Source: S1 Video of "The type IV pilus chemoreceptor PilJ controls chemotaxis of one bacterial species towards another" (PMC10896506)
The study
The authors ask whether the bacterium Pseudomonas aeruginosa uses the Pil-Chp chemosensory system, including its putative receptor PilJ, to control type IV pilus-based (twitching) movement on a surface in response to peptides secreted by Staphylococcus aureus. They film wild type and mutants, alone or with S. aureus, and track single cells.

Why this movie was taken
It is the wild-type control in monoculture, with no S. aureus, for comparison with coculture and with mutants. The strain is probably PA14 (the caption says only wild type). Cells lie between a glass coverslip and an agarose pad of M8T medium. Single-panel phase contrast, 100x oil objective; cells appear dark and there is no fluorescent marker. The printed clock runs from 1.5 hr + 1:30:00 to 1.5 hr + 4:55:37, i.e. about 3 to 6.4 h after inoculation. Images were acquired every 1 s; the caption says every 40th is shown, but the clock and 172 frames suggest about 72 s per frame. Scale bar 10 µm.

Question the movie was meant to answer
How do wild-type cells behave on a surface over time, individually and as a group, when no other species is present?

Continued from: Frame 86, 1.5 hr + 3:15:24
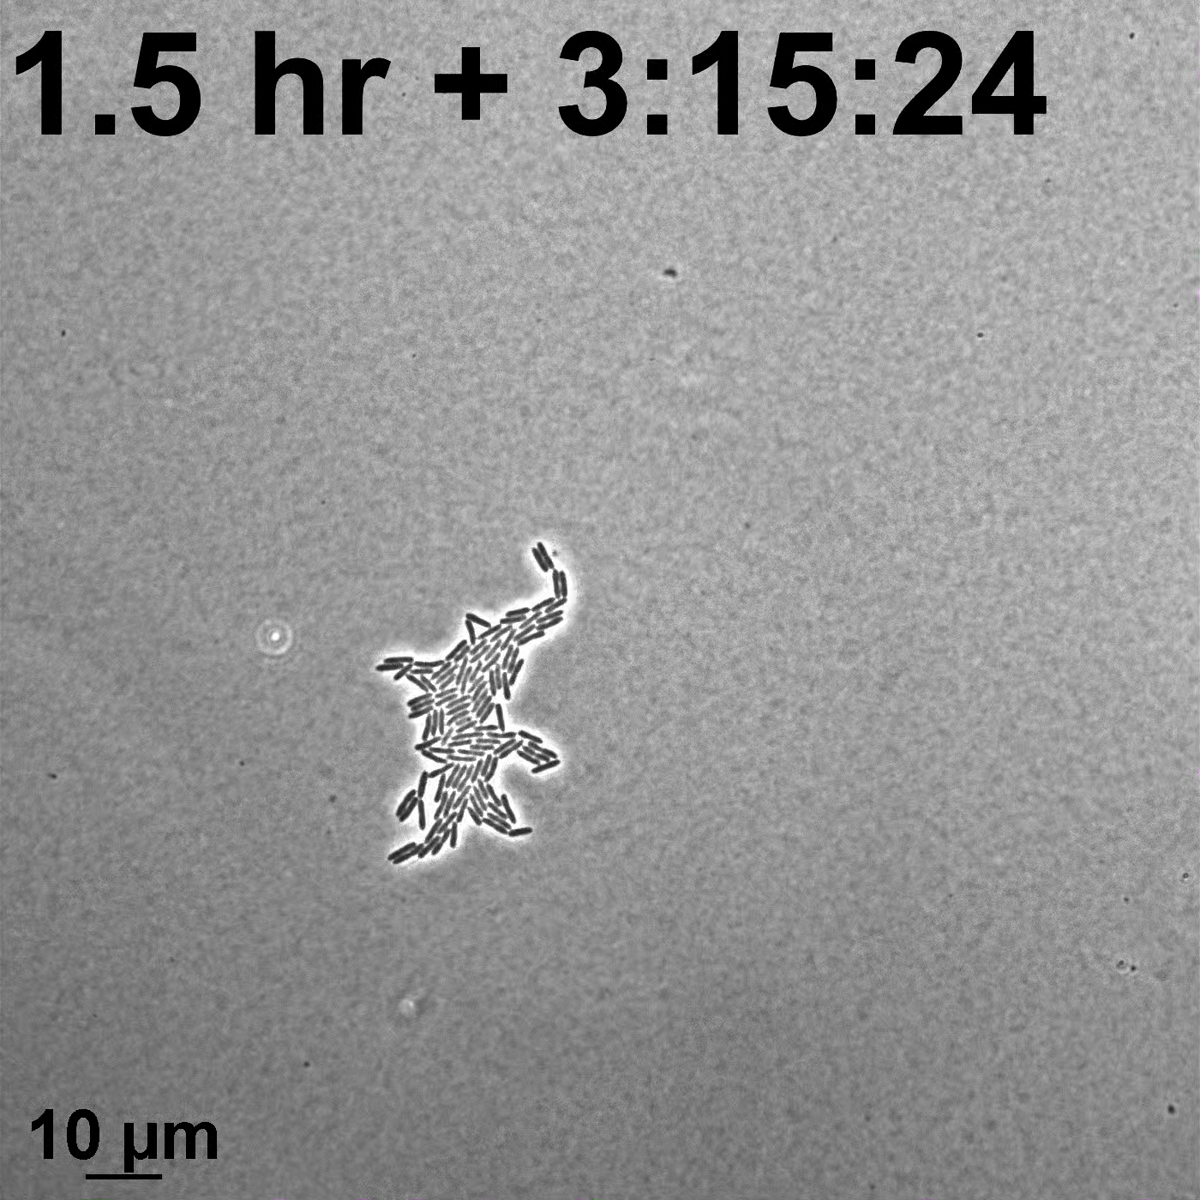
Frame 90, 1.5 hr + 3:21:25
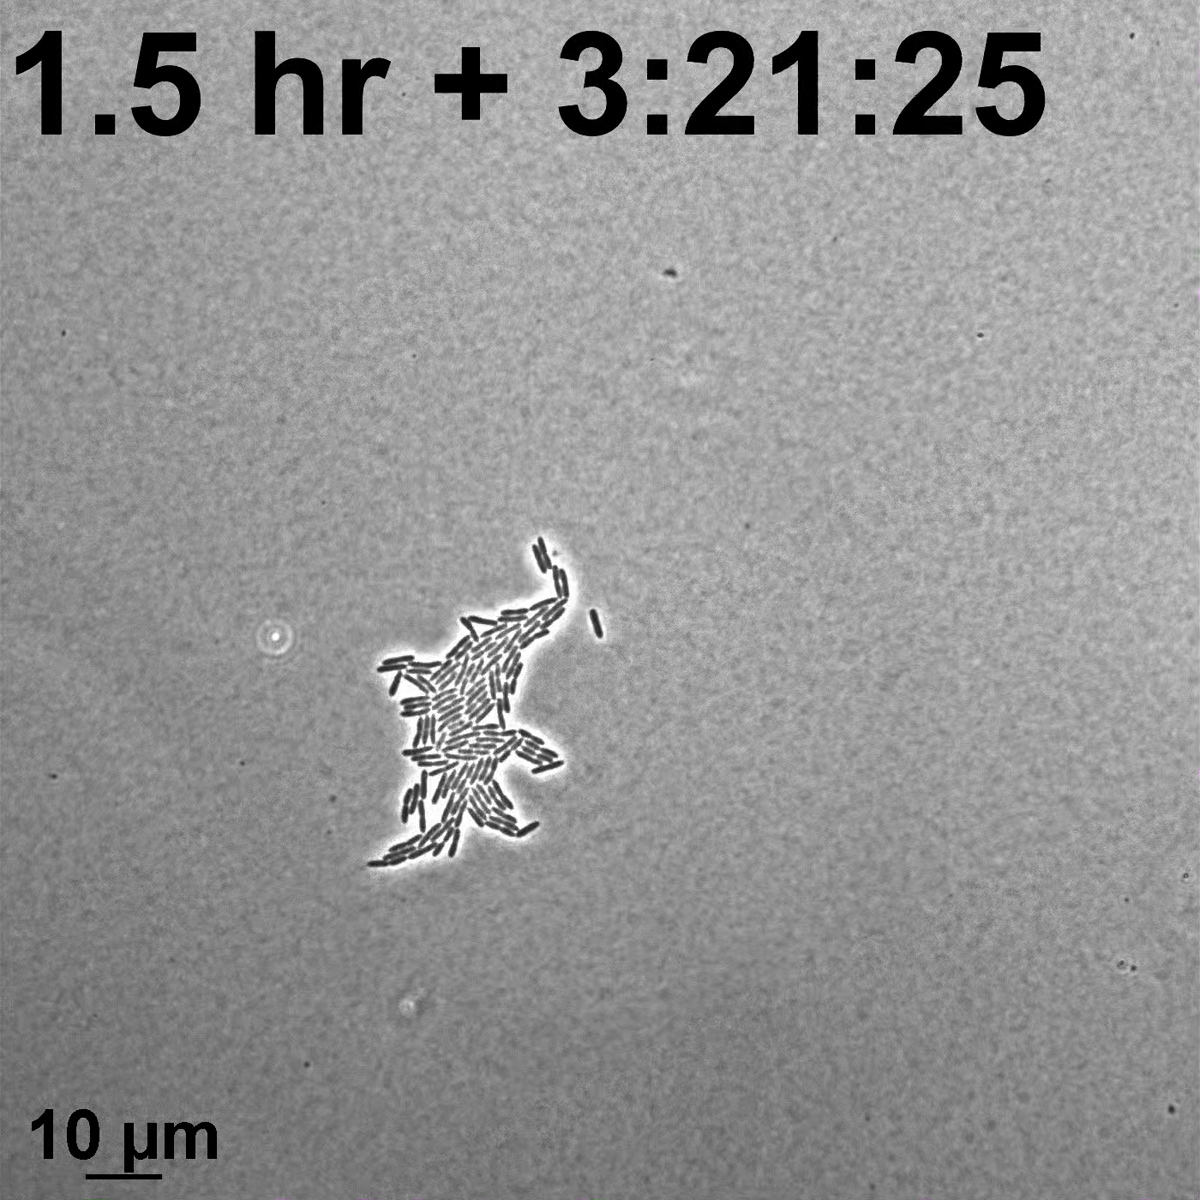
A *Pseudomonas aeruginosa* rod now lies alone on open surface for the first time, roughly 4 µm from the bend of the broad-end arm. It was absent at 3:18:24 and is there at 3:21:25. Growth pressure would not easily carry one cell clear of its neighbours, so twitching is the better explanation. It almost certainly comes from this colony: no other cells are in view, and a visitor from beyond the field would have had to cover more than 70 µm in 3 min, far faster than any rod here. A rod at the bend is a candidate, since it slides outward by over 1 µm up to 3:18:24 and no longer protrudes at 3:21:25, but it could instead have slid back, because the departure itself was not captured.

The side branch adds evidence of active pulling: a rod reaches outward about 2 µm by 3:18:24, and by 3:21:25 that reach is gone and a rod beneath it splays from the branch. Pole reversal or opposing pilus pulls could produce such an out-and-back movement, whereas elongation alone could not. A bundle at the former narrow tip advances about 2 µm, mostly between 3:16:53 and 3:18:24. The broad-end leading pair hardly moves, so motility still differs from cell to cell.

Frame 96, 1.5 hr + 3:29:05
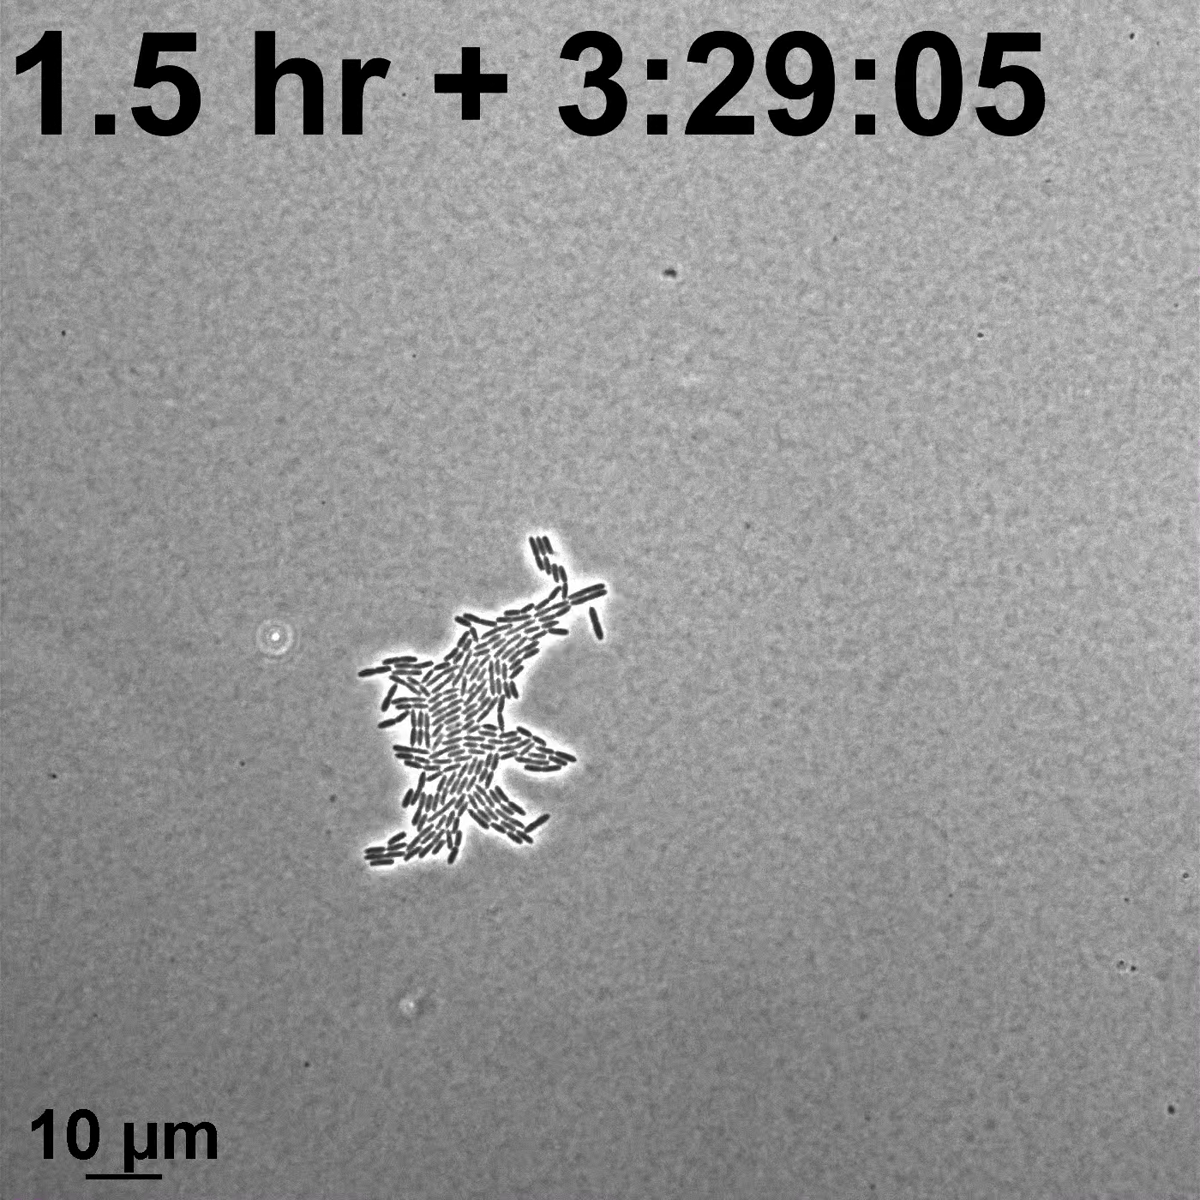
The *P. aeruginosa* rods at the bend of the broad-end arm break out sideways, while the lone cell they approach stays put. Rods first jut from the bend between 3:23:43 and 3:26:01, and by 3:29:05 a side-by-side pair reaches about 5 µm beyond it, across the former path of the arm. At a 45 min doubling time, one rod gains only about 0.5 µm in this interval, so pilus retraction probably drives most of that move. The pair ends close to the lone rod, but a single approach is no evidence of attraction.

The lone rod lengthens slightly without travelling, so freedom from sisters is not enough for continuous twitching; its pili may be idle or its body stuck to the surface. At the front of the same arm, the long pair gives way to several shorter rods, probably by division, with almost no advance. The side branch extends 2 to 3 µm, again mostly by 3:26:01, while the peeled flank gap near the narrow tip largely closes by 3:29:05. Peeling is therefore partly reversible.

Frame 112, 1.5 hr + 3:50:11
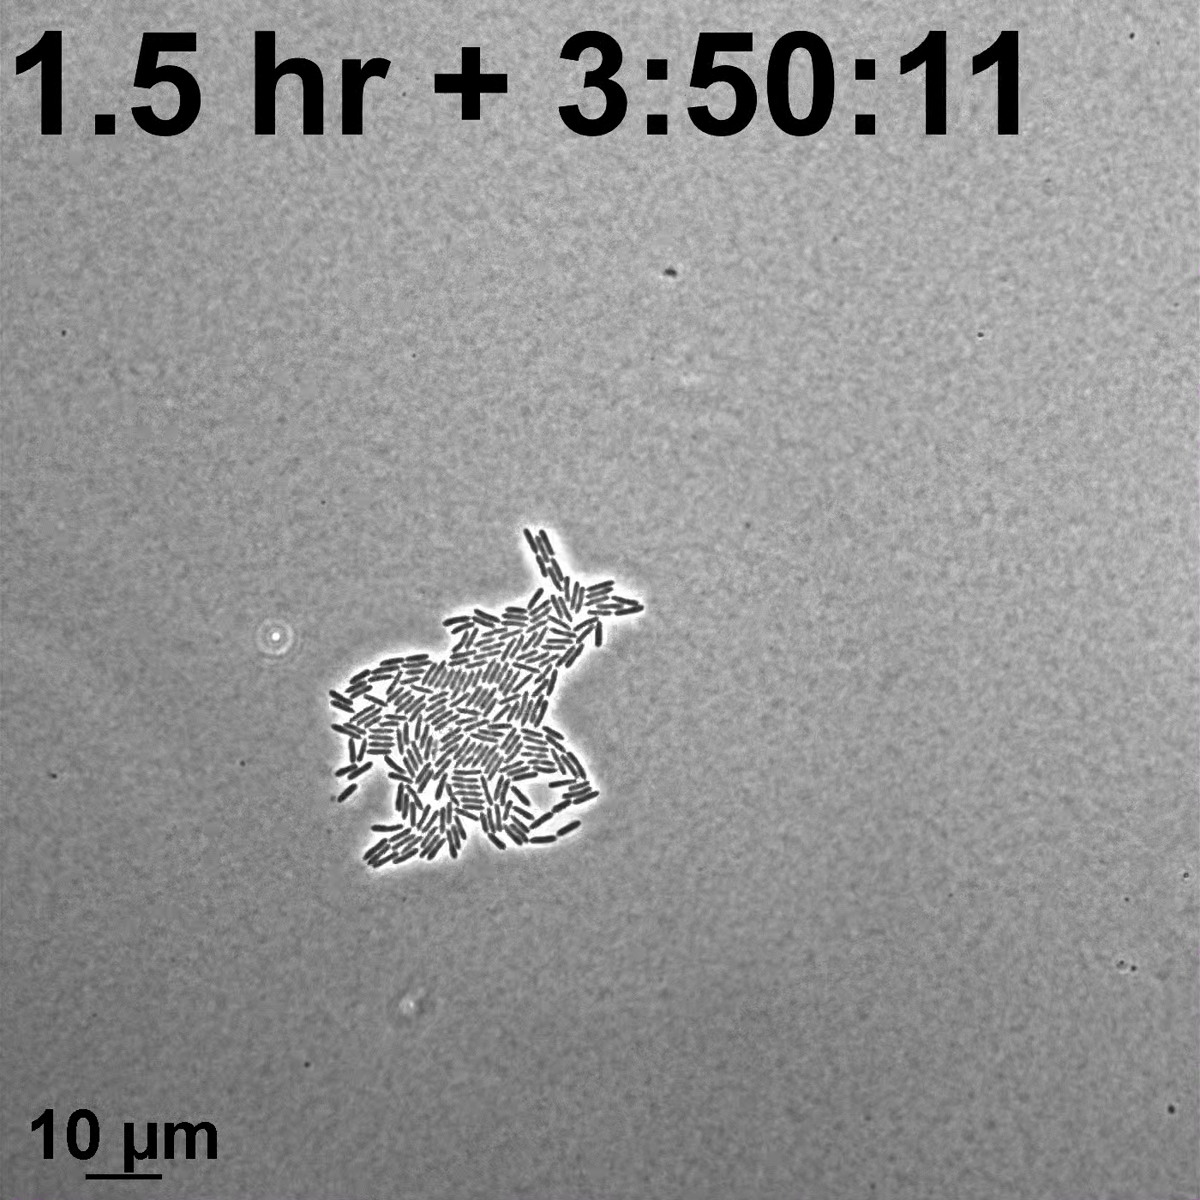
The *P. aeruginosa* cells now spend most of their growth broadening the colony, while rods at its edges repeatedly leave and rejoin. Cell-covered area rises by more than a third over these 21 min, as a 45 min doubling time predicts, yet the colony hardly lengthens; its body spreads sideways, and new cells fill the notches between arms.

The clearest motility yet comes from a single free rod. It lies apart beside the side branch by 3:32:58 and by 3:35:20 lies about 5 µm away, still clear of all neighbours, then rests. With no sister to push it, growth cannot explain this; pilus retraction can. Colony rods touch it by 3:40:01, and a rod is apart there again by 3:43:57, so departure and contact alternate, although identity is uncertain.

By the bend, the once-lone rod hardly moves and colony rods reach it by 3:35:20, so the colony regains it without any homing. Another rod slips off the narrow-tip bundle by 3:37:41 and waits off the flank arm; by 3:47:50 rods bridge that arm and the bundle, enclosing open surface. The bend pair pauses, then breaks into a converging wedge and advances about 4 µm, mostly after 3:44:43. Departures thus remain short, with sister contact probably recapturing cells.

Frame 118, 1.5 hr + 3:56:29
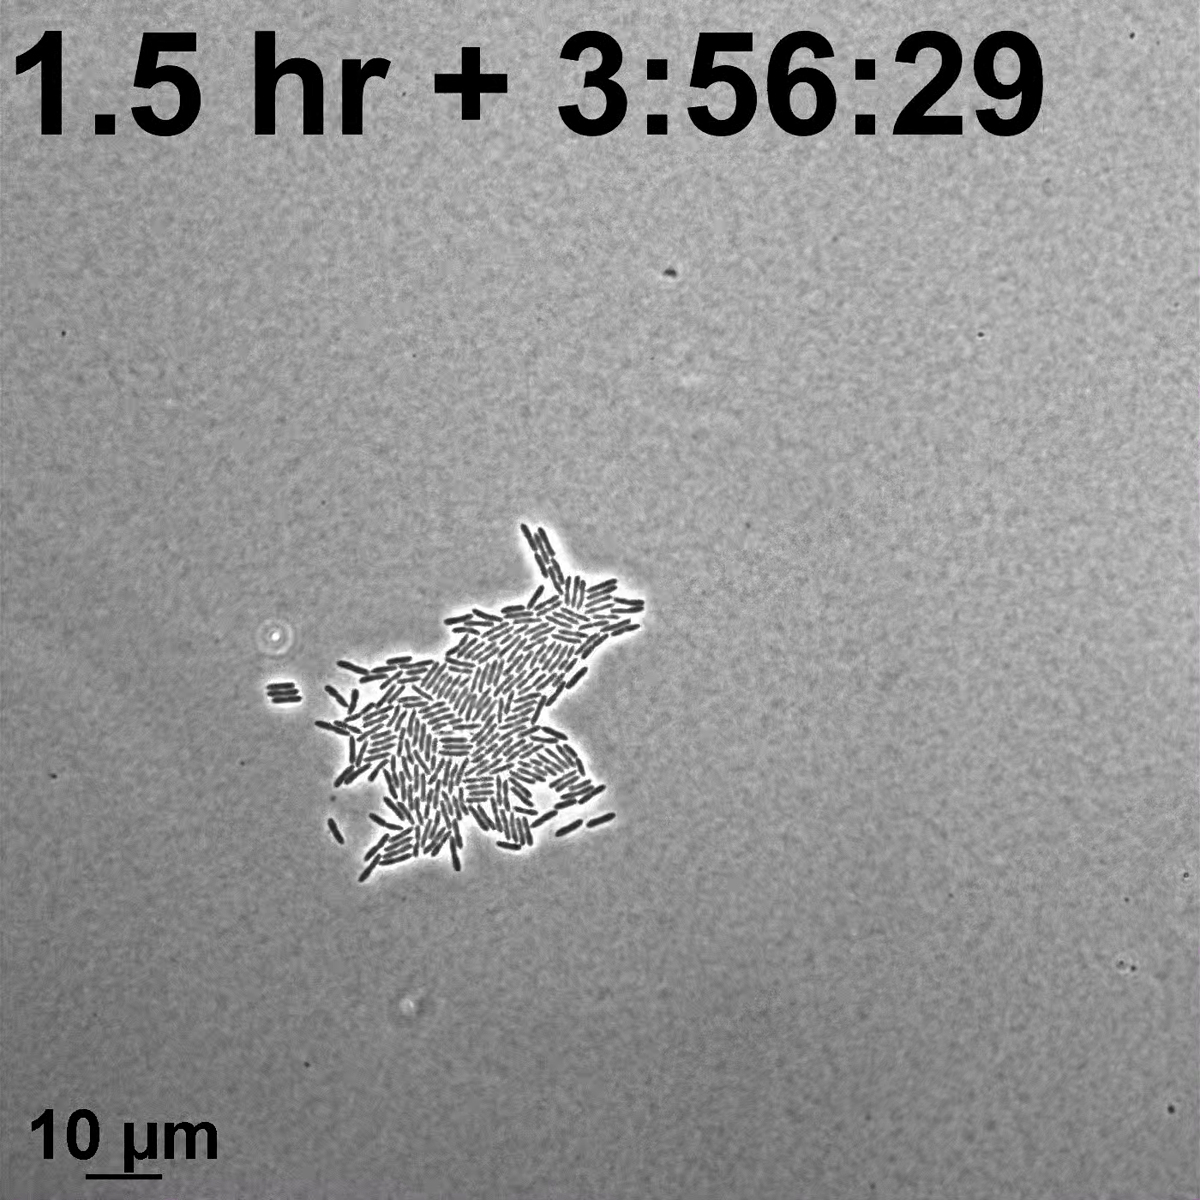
Three *P. aeruginosa* rods leave the colony together, side by side, as a small raft: the first group departure here. Beside the side branch, the front advances about 2 µm between 3:50:58 and 3:52:33, then creeps until 3:54:08. It gains roughly 4 µm by 3:55:42, and the raft is free. By 3:56:29 the trio has gone nearly 1 µm farther and turned slightly, though no colony cell touches its rear. Pilus retraction is therefore much likelier than growth pressure. Lateral adhesion, perhaps through surface polymer or tangled pili, probably keeps the sisters aligned.

The nearby lone rod, apparently the same cell throughout, travels about 5 µm and swings roughly 70° by 3:53:21, then stops. With no neighbours to push it, this too points to twitching in bursts.

Recapture is thus not the only fate of departing cells, and rafts can move away from the colony. Meanwhile the wedge's notch fills, as expected from growth, while the long front arm barely advances.

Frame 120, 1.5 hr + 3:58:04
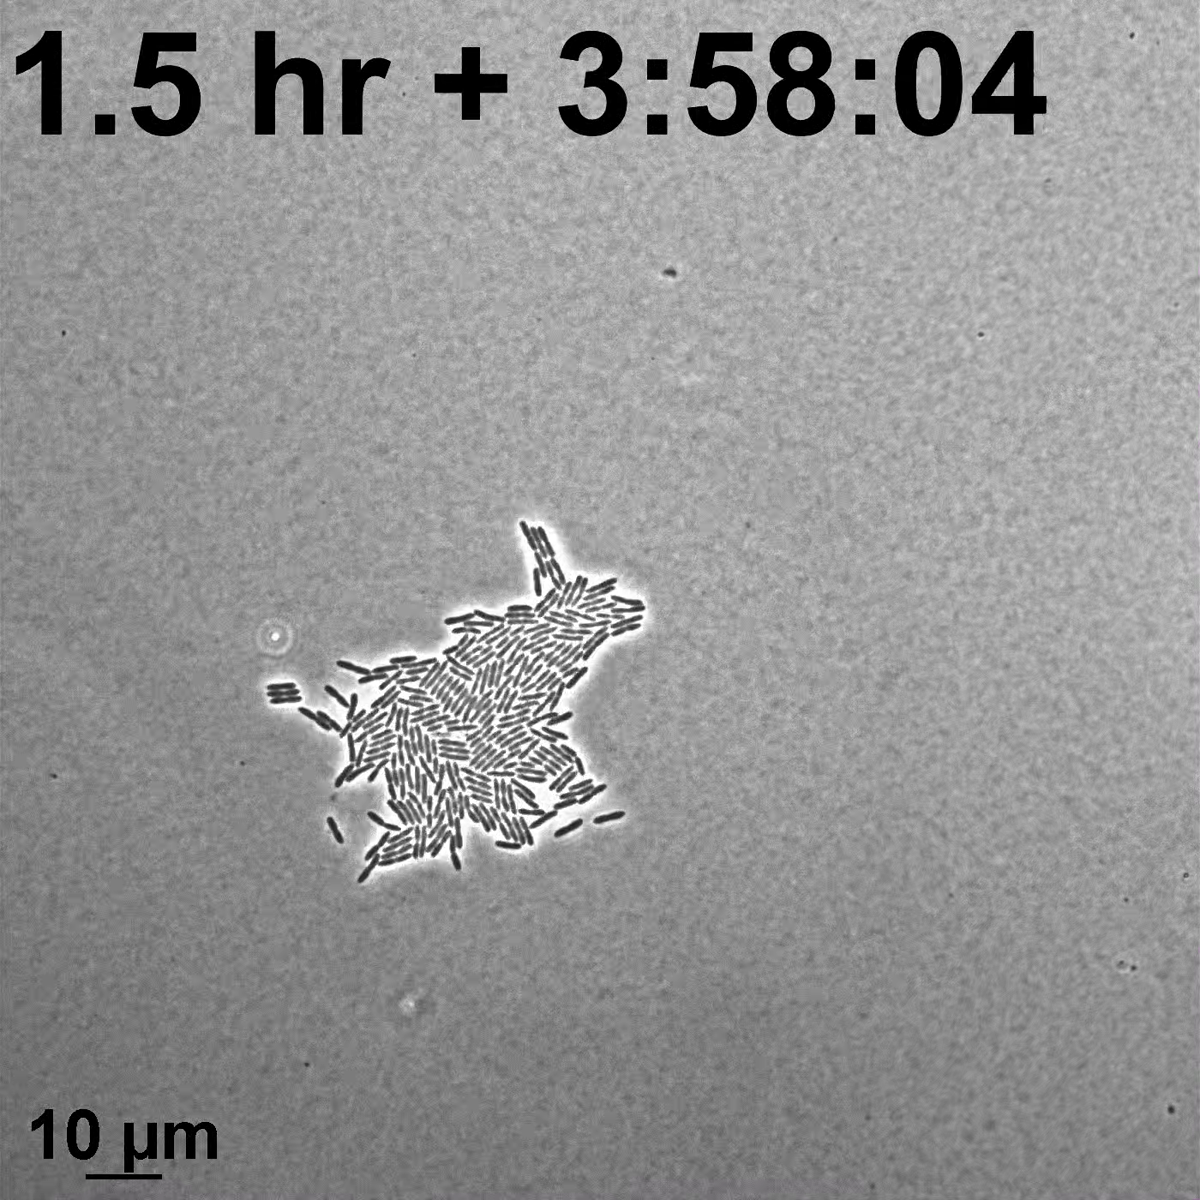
The trio raft has stopped: its three *P. aeruginosa* rods stay aligned, with almost no advance over these 95 s. The group therefore shares the burst-and-pause behaviour of single cells, and a free rear has not given it a sustained run. Its pili may be idle, or the rods may be pulling against one another or stuck to the surface.

Behind it, rods at the colony edge push out by about 3 µm and turn toward the raft's side, almost entirely by 3:57:16, then hold just short of it. Elongation at a 45 min doubling time would add only about 0.1 µm per rod, so pilus retraction is the likely cause. Following a trail of surface polymer left by the raft is possible, but one approach cannot show that.

On the far flank, the outer of two detached rods slips about 1 µm farther away after 3:57:16, while its partner stays put. The lone rod that swung round earlier remains still, and the front arm hardly advances. Cells still seem to switch between moving and resting independently.

